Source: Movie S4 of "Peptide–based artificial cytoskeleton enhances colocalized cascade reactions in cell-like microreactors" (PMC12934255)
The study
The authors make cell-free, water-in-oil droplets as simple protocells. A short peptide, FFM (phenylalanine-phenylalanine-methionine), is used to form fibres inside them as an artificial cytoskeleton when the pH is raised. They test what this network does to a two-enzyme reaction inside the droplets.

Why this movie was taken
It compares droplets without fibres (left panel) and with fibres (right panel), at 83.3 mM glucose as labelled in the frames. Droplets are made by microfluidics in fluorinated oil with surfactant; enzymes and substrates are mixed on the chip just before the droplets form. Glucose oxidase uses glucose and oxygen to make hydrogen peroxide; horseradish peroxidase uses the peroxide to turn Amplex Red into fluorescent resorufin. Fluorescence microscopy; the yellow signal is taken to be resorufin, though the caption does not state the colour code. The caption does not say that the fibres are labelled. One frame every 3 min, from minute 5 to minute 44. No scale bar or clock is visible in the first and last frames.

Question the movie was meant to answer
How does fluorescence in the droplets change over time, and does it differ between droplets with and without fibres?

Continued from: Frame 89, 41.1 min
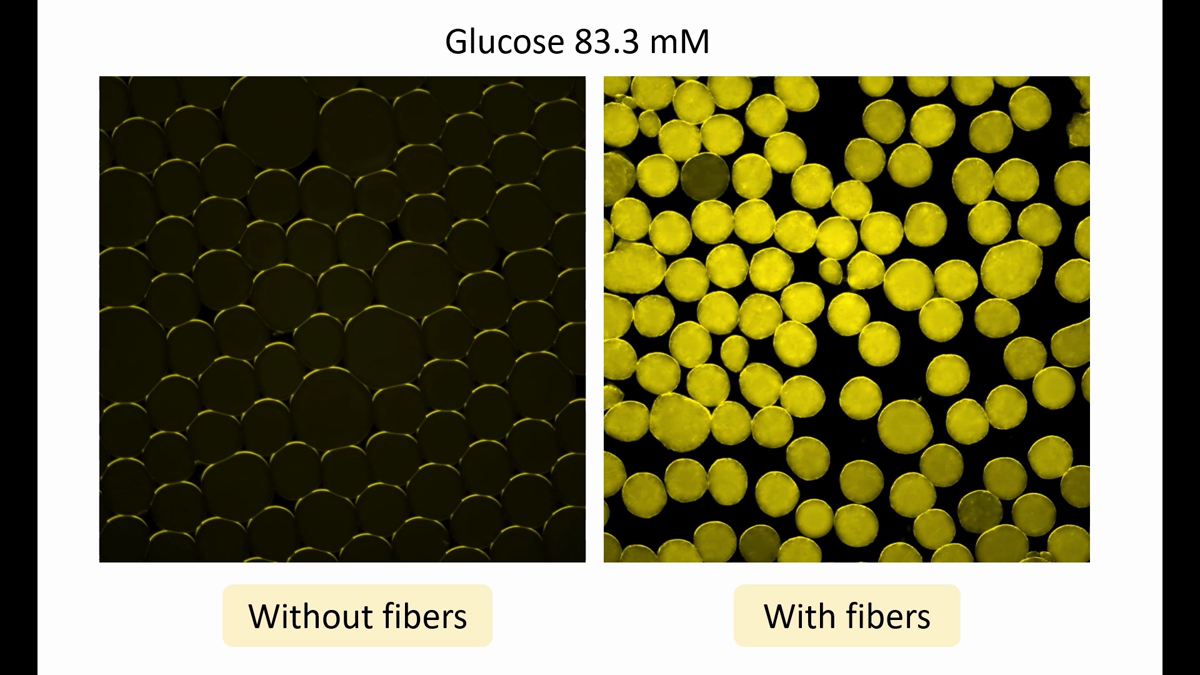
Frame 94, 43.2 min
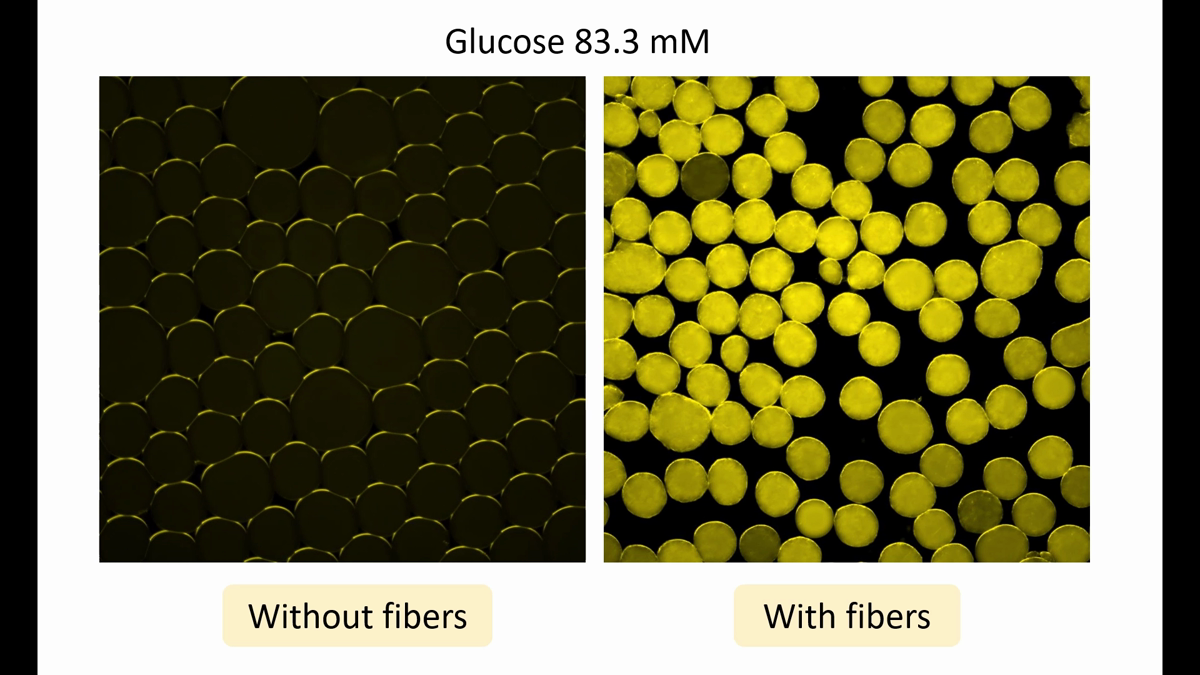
Neither population visibly changes over this interval. The weakly lit last starter, its bright neighbours and the two dim lower droplets all keep their resorufin signal, and the fibre-free droplets stay evenly faint in the same packing. This is probably one acquisition still on screen, so it cannot show whether the last starter goes on to a steep rise or whether the others have finished.

Near the end of the movie, almost every fibre-containing droplet has accumulated strong product signal after its own delay, while no fibre-free droplet in view has. The movie therefore supports higher detectable product with the fibre preparation, but does not separate fibres from higher pH, peptide or packing. A flat, faint signal since 5 min also need not mean idle enzymes: the fibre-free droplets could be inhibited, still in a long lag, or have made resorufin early and lost it by over-oxidation or leakage. A pH measurement, peptide kept unassembled at matched pH, and resorufin added directly would help distinguish these.

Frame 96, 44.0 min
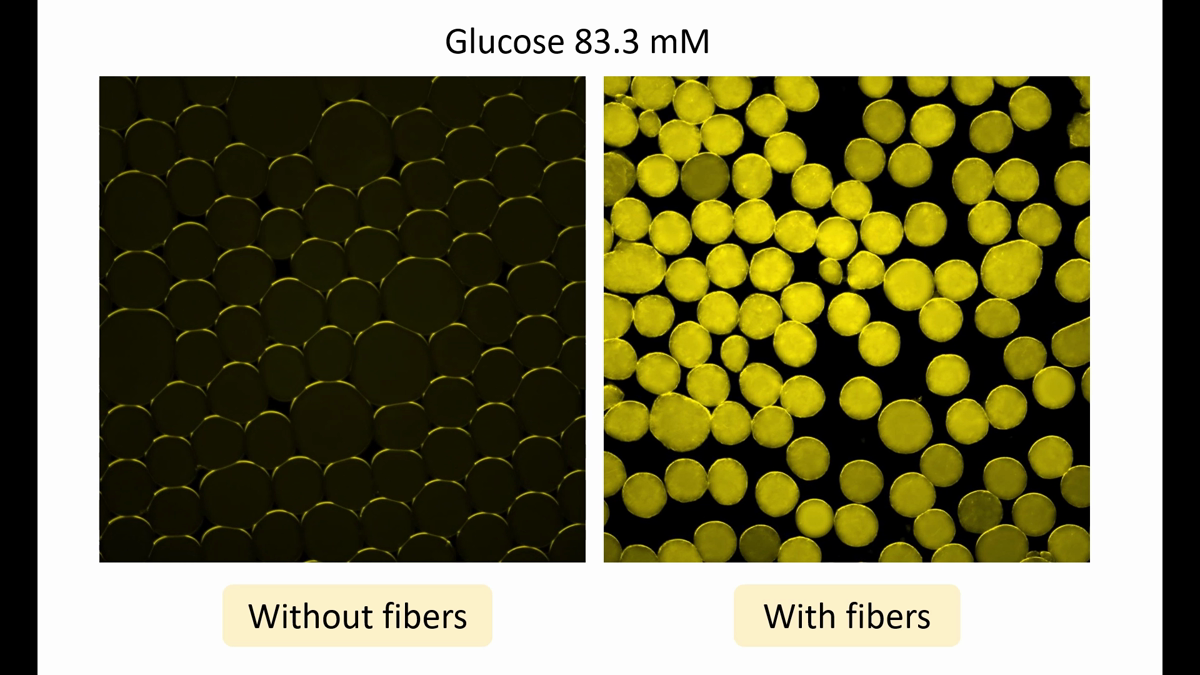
The last late fibre-containing droplet is still accumulating resorufin, but more gently than its predecessors. Its signal rises from weak to moderate in the one new image of this interval and stays even throughout, while bright droplets surround it. Earlier laggards usually gained far more in their steepest step. A low peroxidase or glucose oxidase load could slow synthesis, and slow dye entry from neighbours could look the same, so a long lag may not be the whole explanation. The single step cannot give its true rate, and the movie ends before it levels off.

The other fibre-containing droplets hold nearly steady, with many early ones fading by a few per cent. This fits Amplex Red running out or loss overtaking production. The smooth dim droplet in the lower area, bright at the start, has now lost over 40% of its first signal, and its mottled companion is back near its starting level. Fibre-free droplets shift in the oil but remain evenly faint. The movie ends with a large difference in detectable product, associated with the fibre preparation; whether the network itself causes it remains open.

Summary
Each droplet is a protocell in which glucose oxidase turns glucose and oxygen into peroxide, and horseradish peroxidase uses the peroxide to make resorufin. At 5 min, fibre-free droplets hold faint signal, while most fibre-containing droplets are darker inside and three are already bright. From about 15–19 min, fibre-containing droplets build up resorufin from several foci: two corners along one edge and a distant pair. By 30.9 min strong signal fills the region around the cluster, and by 37.0 min most droplets in view. The crowded laggards follow by about 41 min, and one last droplet is still only moderate at 44 min. Each droplet seems to wait, roughly double its signal from image to image and level off; early starters level off lower and then dim. The lag may reflect a consumed inhibitor, uneven loading or self-amplifying chemistry, and the plateau Amplex Red depletion, but none was measured. Fibre-free droplets stay faint throughout. Between about 17 and 26 min a dark pocket, probably air, pushes into their field, covers about a third of it and then leaves.

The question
The movie clearly answers how fluorescence changes and that the populations differ. Fibre-containing droplets go from mostly dark (5.0 min) through a partly bright mixture (19.4 and 30.9 min) to almost all bright (37.0 and 44.0 min). Fibre-free droplets show no clear rise in their typical signal, although reshuffling allows only population-level comparison. The authors' companion movie at 200 mM glucose shows the same spread in fibre-containing droplets, but there fibre-free droplets brighten slowly, so the relay can probably run without fibres, only faintly.

It only partly answers whether fibres speed the enzymes. The fibre preparation also involves raised pH, which can itself brighten resorufin, and packing differs too. Matched display settings are assumed and only one field per condition is shown. Images about 3 min apart are held on screen, the first one longest, so labelled times are approximate and precise rates are out of reach.

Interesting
1. Start times are staggered and strongly grouped in space, spreading from the foci (16.9–37.0 min). Peroxide, resorufin or another small molecule may cross the oil, or neighbours may share loading or oxygen. The pattern is clear, the coupling uncertain: dark droplets long persist beside bright ones. Resorufin can promote its own formation under light [PMC7954804], which could explain the near-doubling. Test by spacing droplets apart, varying light exposure, or placing enzyme-loaded droplets beside ones lacking glucose oxidase.

2. Early starters plateau lower than late ones and later lose signal, about 13–17% from their peak at the median by 44 min, most widely between 39.9 and 41.1 min. Over-oxidation of resorufin, leakage or bleaching could cause the loss; uneven illumination may contribute to the different plateaus. The dimming is fairly certain, its cause not. Test with resorufin-only droplets, added catalase and varied light exposure.

3. Fibre-free droplets beside the pocket stay nearly as faint as the rest (19.4–25.5 min). If it is air, oxygen shortage is unlikely to be what holds them back. I hold this weakly, because the pocket's content is not stated and it stays only briefly. Test by running both populations in oxygen-rich and oxygen-poor oil. The pocket also explains part of the fibre-free drift, so the immobility of fibre-containing droplets is not evidence that fibres make them stick.

